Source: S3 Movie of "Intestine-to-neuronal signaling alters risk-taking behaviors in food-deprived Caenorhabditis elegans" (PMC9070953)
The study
The authors remove adult C. elegans from food for a few hours, test how this affects their responses to repellents and attractants, and ask which transcription factors and signals between tissues are involved.

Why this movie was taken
It is a sample from the live time-course imaging of HLH-30 (the worm TFEB, a transcription factor) during food deprivation. One day-1 adult hlh-30::gfp transgenic animal, anaesthetised with tetramisole in low-melt agarose without food, is shown whole in a single greyscale panel. Grey signal is HLH-30::GFP, so brightness shows where the tagged protein is; the authors scored its location (nucleus or cytoplasm) in intestinal cells. Each frame is a maximum intensity projection of a spinning disk confocal stack (10X objective, 5 µm stacks), one every 10 min. The printed clock gives minutes since food removal, 45 to 225 min; earlier times were lost to preparation. There is no well-fed animal in this movie. Playback 3 fps. Scale bar 100 µm.

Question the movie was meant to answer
Does the location of HLH-30::GFP within intestinal cells change while the animal is without food, and if so, when and how?

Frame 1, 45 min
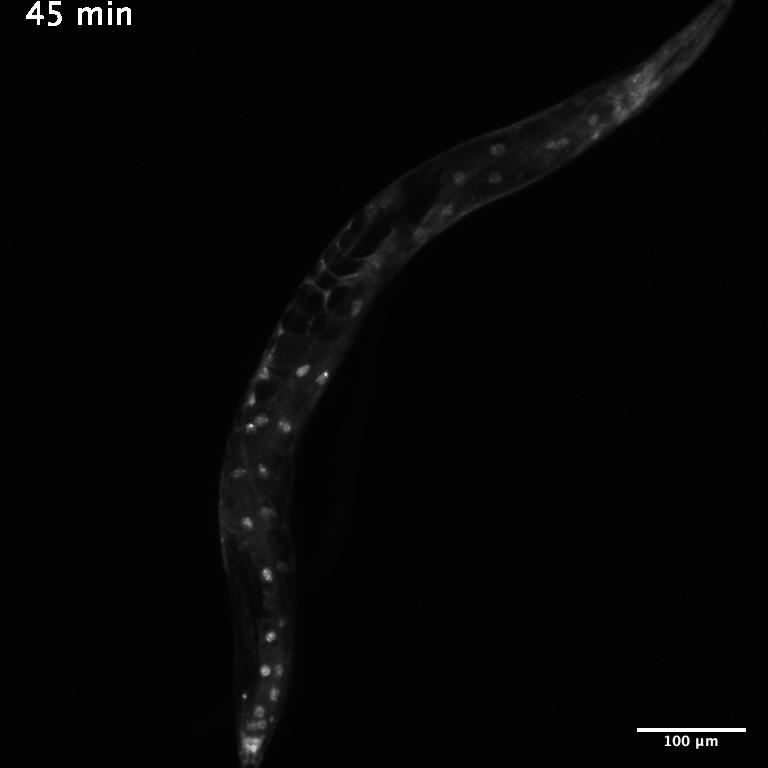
The worm's intestine, a tube of 20 large, mostly binucleate cells, absorbs food, stores fat and senses nutrients. HLH-30, like mammalian TFEB, is known from other work to be held largely in the cytoplasm when food is plentiful, partly through TOR-dependent control. When nutrients fall, it enters the nucleus and activates autophagy, lysosomal and lipid-breakdown genes. The study asks whether this gut response belongs to the signalling that changes how a hungry animal behaves toward repellents and attractants. The movie tests its first step: when HLH-30 changes compartment.

At 45 min without food, HLH-30::GFP is already concentrated in many intestinal nuclei, seen as compact bodies about 10 µm across along the gut, brighter than the surrounding cytoplasm. The enrichment is uneven: strong in mid-body and posterior cells, weaker in anterior cells just behind the pharynx, where nuclei stand out only modestly. Signal around the pharynx and in the tail probably includes neurons and other tissues, and the dark compartments at mid-body are probably embryos in the uterus with little tagged protein.

Import may therefore have begun before filming, but without a fed baseline, or the first 45 min, I cannot tell how much of this nuclear pool is a response to food loss.

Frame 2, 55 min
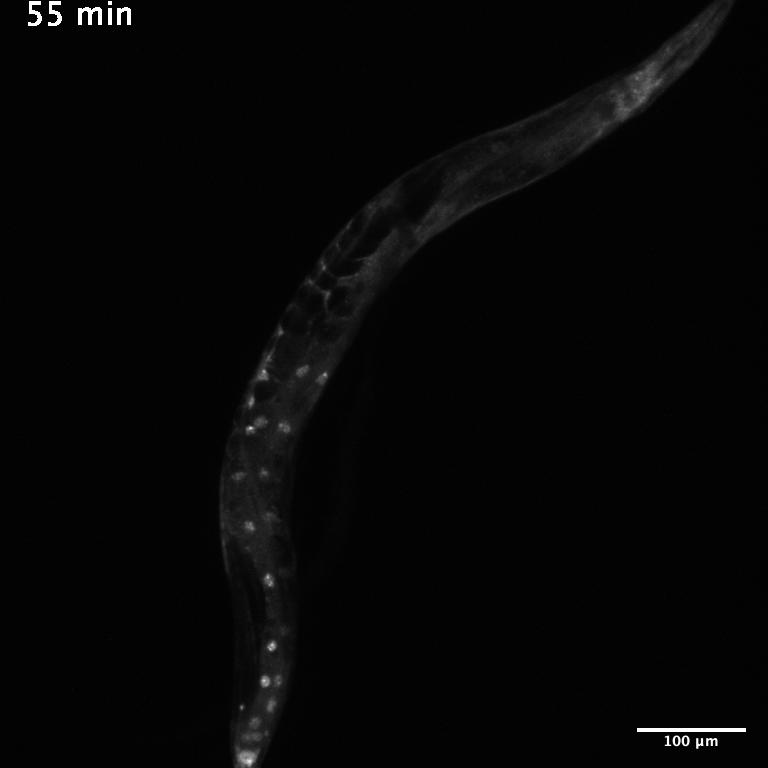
HLH-30 has left the nuclei of the anterior intestine within 10 min, the reverse of the import expected in a hungry animal. The modestly bright nuclei between the pharynx and the embryos hardly stand out now, and the cytoplasm there is an even, diffuse grey, perhaps slightly brighter. That fits export back to the cytoplasm. Bleaching or degradation fits less well, as cytoplasmic signal persists, though a shift of those nuclei out of the imaged depth cannot be fully excluded.

Export is under way further back too, unevenly. The mid-body nuclei beside the rear embryos have lost a third to a half of their contrast without emptying, and the gut nucleus nearest the rectum about a third. The brightest posterior nuclei, slightly further forward, have lost almost nothing. Cells along the gut therefore differ in how they hold the protein, and the anterior ones, with the smallest nuclear pool, cleared first.

My suggestion that import was under way at 45 min now looks weaker: some of that nuclear pool may have been a transient response to handling, anaesthetic or mounting. TOR-dependent phosphorylation and export could explain the exit, but this movie does not test that.

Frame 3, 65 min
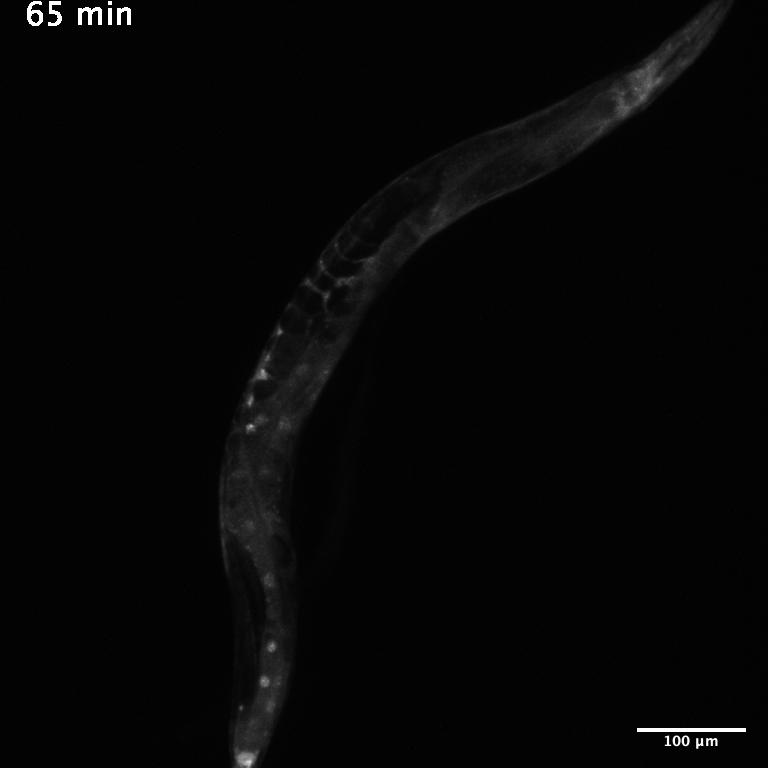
HLH-30 is now leaving the mid-body intestinal nuclei too, so the exit that began behind the pharynx has become nearly gut-wide. The pairs of nuclei beside and just behind the embryos, distinct at 55 min, have faded to faint patches barely above a cytoplasm that is now slightly brighter and more even. The nuclei closest to the rectum have also almost emptied, while two nuclei slightly further forward have dimmed but remain clearly enriched.

Small bright bodies along the body wall beside the embryos, probably non-intestinal cells, and the bright tissue behind the end of the gut hold their signal. This argues against bleaching or a focus shift and favours net nuclear export within intestinal cells. The pace resembles mammalian TFEB, which leaves nuclei within 20 min of refeeding (PMC6098152).

The order is therefore only roughly head to tail, since the rearmost nuclei empty before their forward neighbours. That does not fit a simple signal spreading down the gut. Nor does pool size alone explain it: the brightest mid-body nuclei began with almost as much HLH-30 as those two posterior ones, yet started to empty earlier. Renewed TOR activity or recovery from mounting stress could drive the exit; neither is tested here. So far, an hour without food has not kept HLH-30 in these nuclei.

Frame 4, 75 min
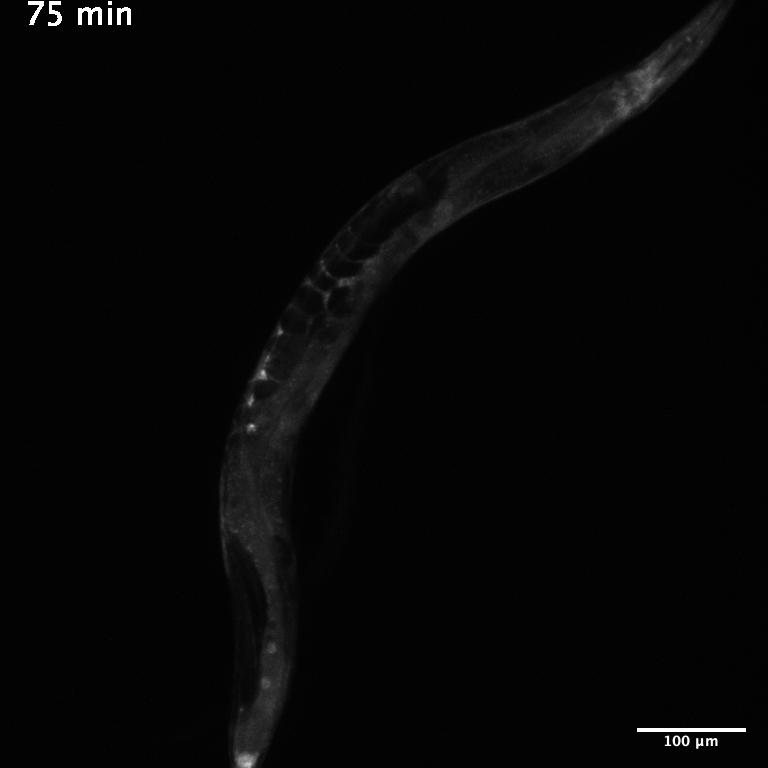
HLH-30 has now left nearly all the visible intestinal nuclei, completing in the mid-body the exit seen earlier toward the head. The nuclear pair just behind the embryos, still faintly enriched at 65 min, has merged into an even cytoplasm. In the posterior gut most nuclei have also disappeared into their surroundings. The last two clear ones persist with about a third of their starting contrast, while the cytoplasm around them is slightly brighter.

This redistribution, with the bright non-intestinal bodies beside the embryos and the tissue behind the gut largely unchanged, again favours net export over bleaching or loss of protein. Those two posterior nuclei follow the same course about 10 min behind mid-body nuclei that began similarly bright, so a later start, slower export or continued import there explains the delay better than pool size alone.

By 75 min, then, most of this gut has its HLH-30 in the cytoplasm despite the absence of food. Any fasting-driven nuclear entry must either come later or have been brief and early; this movie cannot yet distinguish these.

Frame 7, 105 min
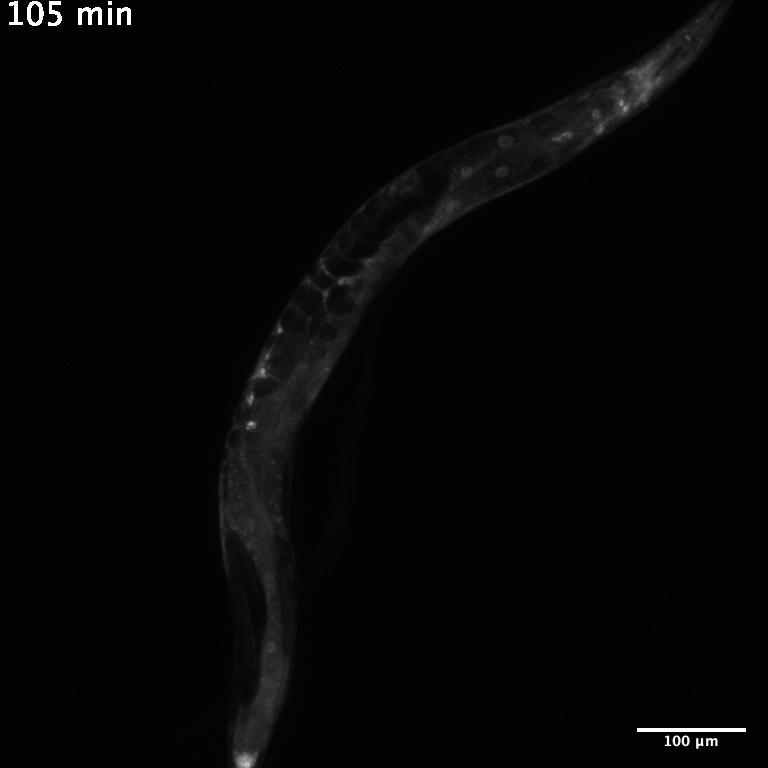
HLH-30 is now re-entering the nuclei of the anterior intestine, the cells that emptied first. The frontmost gut nuclei lead, already recognisable at 85 min in the places they held at 45 min. Those between them and the embryos are barely hinted at by 85 min, recognisable by 95 min and distinct by 105 min, while the surrounding cytoplasm darkens slightly. This favours import of existing protein over new synthesis. Several nuclei have a dim centre, probably the large nucleolus excluding HLH-30. Two smaller bodies, about 5 µm across, also brighten against the rear of the pharynx. They are half the width of a gut nucleus and their identity is unclear.

The rest of the gut has hardly followed. Most mid-body cells remain diffuse, and near the tail one of the last two nuclei has faded out and the other is barely visible. Import at one end during export at the other argues against a whole-animal brightness change and suggests each region sets its own balance. This later entry is a better candidate for a fasting response, possibly through falling TOR activity, than the pool at 45 min, although prolonged anaesthesia and mounting remain alternatives.

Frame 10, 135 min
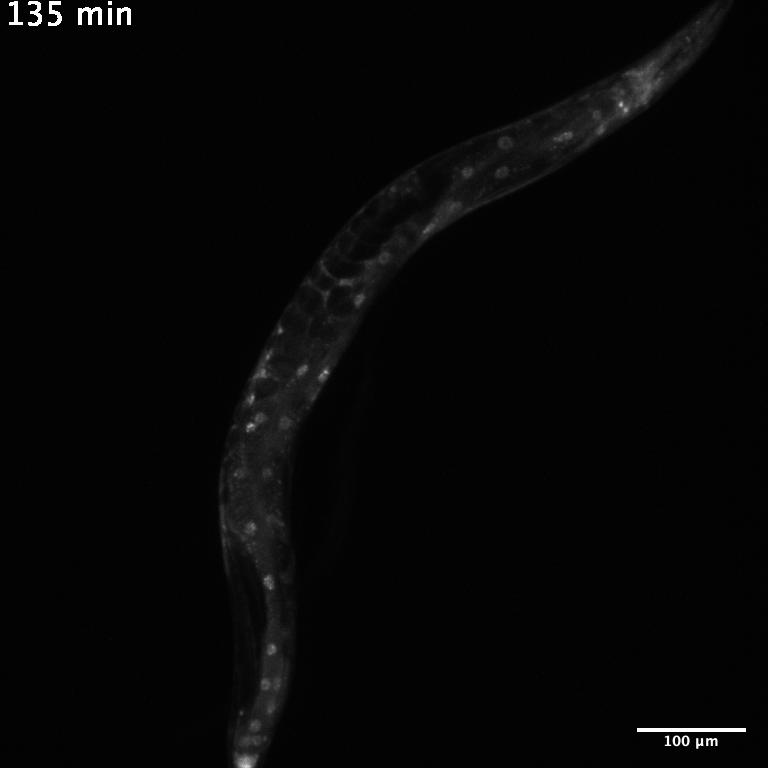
HLH-30 is now entering nuclei along almost the whole intestine, so the import that began behind the pharynx has become a gut-wide response. By 115 min, nuclei appear faintly beside the embryos, behind them and toward the tail. Most are distinct by 125 min. By 135 min the mid-body and posterior ones are somewhat brighter, while the posterior cytoplasm dims slightly. A few nuclei behind the embryos remain weak. The anterior nuclei, by contrast, peak at 125 min and have already begun to dim at 135 min.

Half-filling comes at about 90–105 min in the anterior gut, 115 min beside the embryos and 120–128 min further back, a graded delay from head to tail. The nucleus nearest the rectum refills slightly before its forward neighbours, so a simple travelling wave is not the only reading; a shared cue met with graded sensitivity would look similar. The cue is probably falling nutrient signalling, perhaps reduced TOR activity, though prolonged immobilisation could also contribute.

Anterior nuclei regain roughly their 45-min contrast, but most mid-body and posterior ones reach only a third to three quarters of it. The return strengthens the case that the earlier exit was reversible transport rather than bleaching or degradation. HLH-30 is now placed to activate fasting genes, but their transcription is not visible here.

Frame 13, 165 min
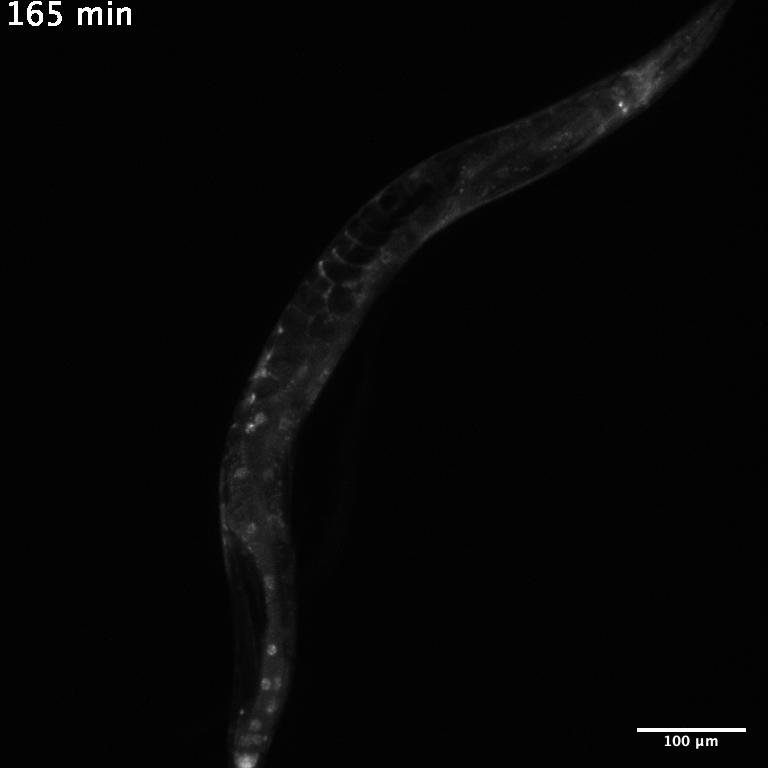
HLH-30 is leaving the intestinal nuclei a second time, again from the head end, while some posterior nuclei are still gaining it. The anterior decline that began at 135 min is obvious by 145 min; those nuclei are faint at 155 min and by 165 min have blended into a diffuse, granular cytoplasm. Most nuclei beside the embryos fade over the same 30 min. Just behind the embryos several weaken but remain visible, and the nuclei closest to the rectum start to fade. The ones slightly further forward in the posterior gut brighten a little more, to 155–165 min.

This opposite movement, with persistent signal behind the gut and in the bodies beside the embryos, argues against general bleaching. The embryos have shifted, so focus may contribute locally.

Anterior cells also imported first, so they seem to run ahead in both directions, and each region's nuclear phase looks like the same pulse with its own delay. For most of the gut the entry was thus a pulse, not a lasting switch; the posterior cells have yet to show this. Food is still absent, so nutrients released from internal stores may be restoring TOR activity, as autophagy does in starved mammalian cells (PMC6697732); that is a guess. One and a half cycles do not establish an oscillation.

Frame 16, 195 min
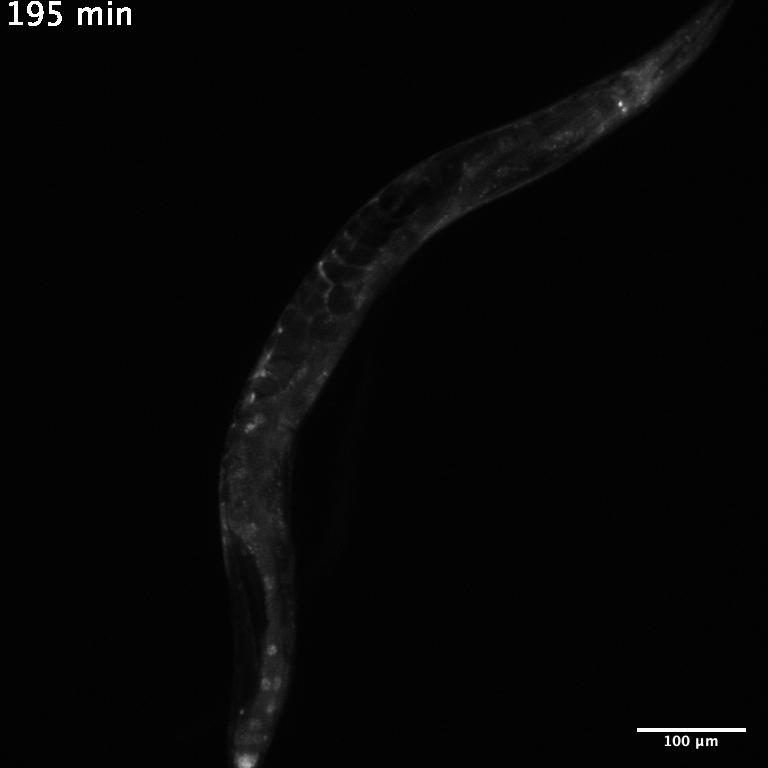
HLH-30 is completing its second exit from most mid-body nuclei, in roughly the same regional order as the first. The nuclei just behind the embryos, still visible at 165 min, are weaker by 175 min and have largely merged into a granular cytoplasm by 185 min. The nuclei closest to the rectum also fade. The few slightly further forward, which had gone on filling until about 165–175 min, only now begin to dim and stay enriched at 195 min, again the last to let go. Anterior cells remain mostly diffuse, with rounded patches too faint to call renewed import.

The pair beside the rearmost embryos is at its faintest at 175–185 min and slightly stronger at 195 min, possibly the first sign of another entry.

The bodies beside the embryos and the signal behind the gut persist, though slightly dimmer, so net export remains the better reading, although small body shifts blur local comparisons. In both exits the rearmost nuclei empty before their forward neighbours, so the order is a repeated regional pattern rather than a strict head-to-tail sequence. It suggests a stable regional difference in the import–export balance, perhaps in nutrient reserves or TOR activity. HLH-30 therefore does not simply accumulate in nuclei over three hours without food.

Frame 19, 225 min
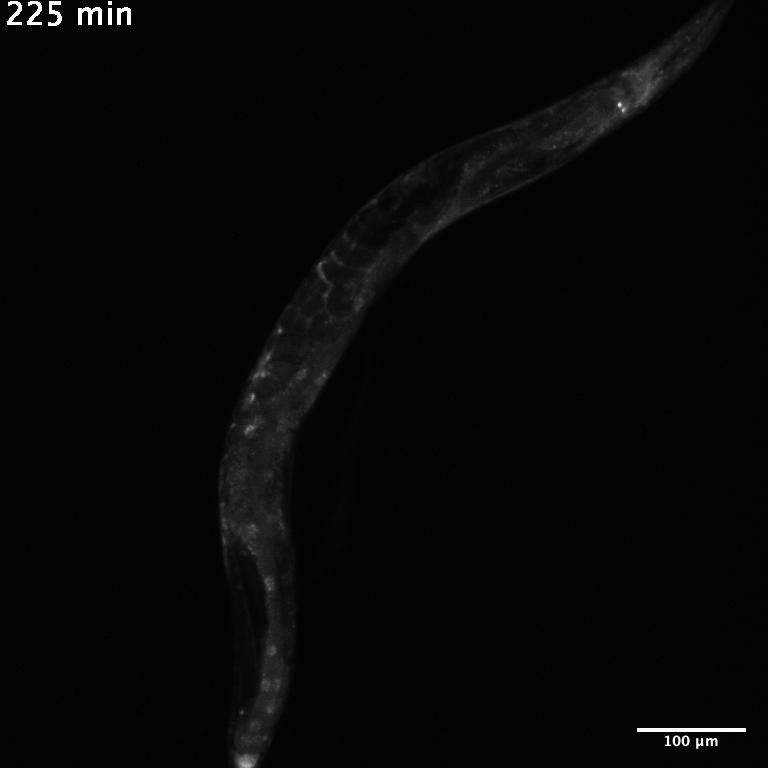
HLH-30 is returning to a subset of intestinal nuclei, a weak and partial third entry, while the last posterior nuclei are still losing it. The pair beside the rearmost embryos, slightly stronger at 195 min, is recognisable by 205 min and clearer by 215 min, then level. One nucleus further toward the tail sharpens over 205–225 min. The enriched nuclei behind it soften instead, two of them by roughly a quarter. Gains beside fading neighbours argue against a brightness change, though small focus shifts could contribute.

Anterior cells remain diffuse and granular. They led both exits and the second entry, but they do not lead this one.

In this animal, HLH-30 moves from most nuclei to cytoplasm by about 75 min, into nuclei by 105–135 min, out of most of them again by 185 min, then partly back from about 195 min. The second nuclear phase lasts longest in the posterior gut, where some nuclei never fully empty again. Food loss is thus accompanied by repeated shuttling rather than steady accumulation. Fluctuating TOR activity, as internal stores are mobilised and spent, is a plausible guess. Without a fed, mounted control, immobilisation stress cannot be excluded, and so few cycles do not establish a regular rhythm.

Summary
The intestine absorbs food, stores fat and senses nutrients. Other work shows that TOR-dependent control helps keep HLH-30 in the cytoplasm when food is plentiful, and that fasting favours its entry into nuclei, where it activates autophagy, lysosomal and lipid-breakdown genes.

In this animal, HLH-30::GFP did not simply accumulate in gut nuclei. At 45 min many intestinal nuclei were enriched. Anterior cells had nearly emptied by 55 min, mid-body cells and those nearest the rectum by about 65–75 min, and the last posterior nuclei had nearly cleared by 105 min. Anterior nuclei had largely refilled by then, peaking at 125 min, and most of the gut followed by 125–135 min. Most mid-body and posterior nuclei regained less than they held at 45 min. A second exit began anteriorly at 135–165 min while some posterior nuclei were still filling. It had reached most of the mid-body by 185 min, while some posterior nuclei stayed enriched. A weak, partial return in a few mid-body nuclei and one further toward the tail ran from about 195 to 225 min.

The reversals, opposite changes in neighbouring regions and persistent non-intestinal signal favour transport between compartments over bleaching or protein turnover. Fluctuating TOR activity, as internal stores are mobilised and spent, is a plausible guess at the cause.

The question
Yes: HLH-30::GFP changes location repeatedly within intestinal cells, and cells along the gut differ in timing. Nuclear enrichment at 45 min gives way to mostly cytoplasmic signal by 75 min (exit under way at 55–65 min). Nuclei refill anteriorly by 105 min and gut-wide by 135 min. Anterior nuclei are nearly empty again at 165 min and most mid-body ones by 185 min, with partial re-entry from about 195 min. The brightest posterior nuclei lag, dimming mainly after 175 min and never fully emptying again.

The movie answers when and how the location changes clearly for this animal, but only partly as a response to food loss. It lacks the first 45 min and a fed, mounted control, so anaesthetic or mounting stress remains possible. One animal and fewer than three full cycles cannot establish a rhythm.

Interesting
1. Opposite ends of the gut can hold opposite states: at 105 min anterior nuclei are filled while posterior ones are nearly empty, and by 165 min the reverse holds. Refilling is graded, half complete at about 90 min just behind the pharynx and 125 min toward the tail, although the nucleus nearest the rectum breaks the order. Anterior cells may sense nutrients differently or hold smaller reserves; the first four gut cells are known to be a distinct compartment in their response to fasting (PMC13675006). I am fairly confident of the pattern, but not of its cause. Tracking single nuclei in many animals alongside a TOR activity reporter, with TOR reduced in selected gut regions, would test this.

2. The intestinal cytoplasm of the anterior gut, and more modestly part of the mid-body, becomes more granular from about 105–125 min and stays so to 225 min. It rises gradually and does not reverse when nuclei fill or empty. HLH-30 could be gathering on lysosomes, as TFEB does in mammalian cells, but the lack of cycling fits autofluorescent gut granules growing more visible at least as well. Confidence is low. A lysosomal marker and non-GFP siblings would separate these.

3. Two compact bodies, about 5 µm across, brighten against the rear of the pharynx from 85 to 125 min and stay bright to 225 min, while the larger intestinal nuclei just behind them fill and then empty. They may be other cells that do not cycle HLH-30, or accumulated fluorescent material. Confidence is moderate that they are not ordinary gut nuclei; cell-type and nuclear markers would identify them.

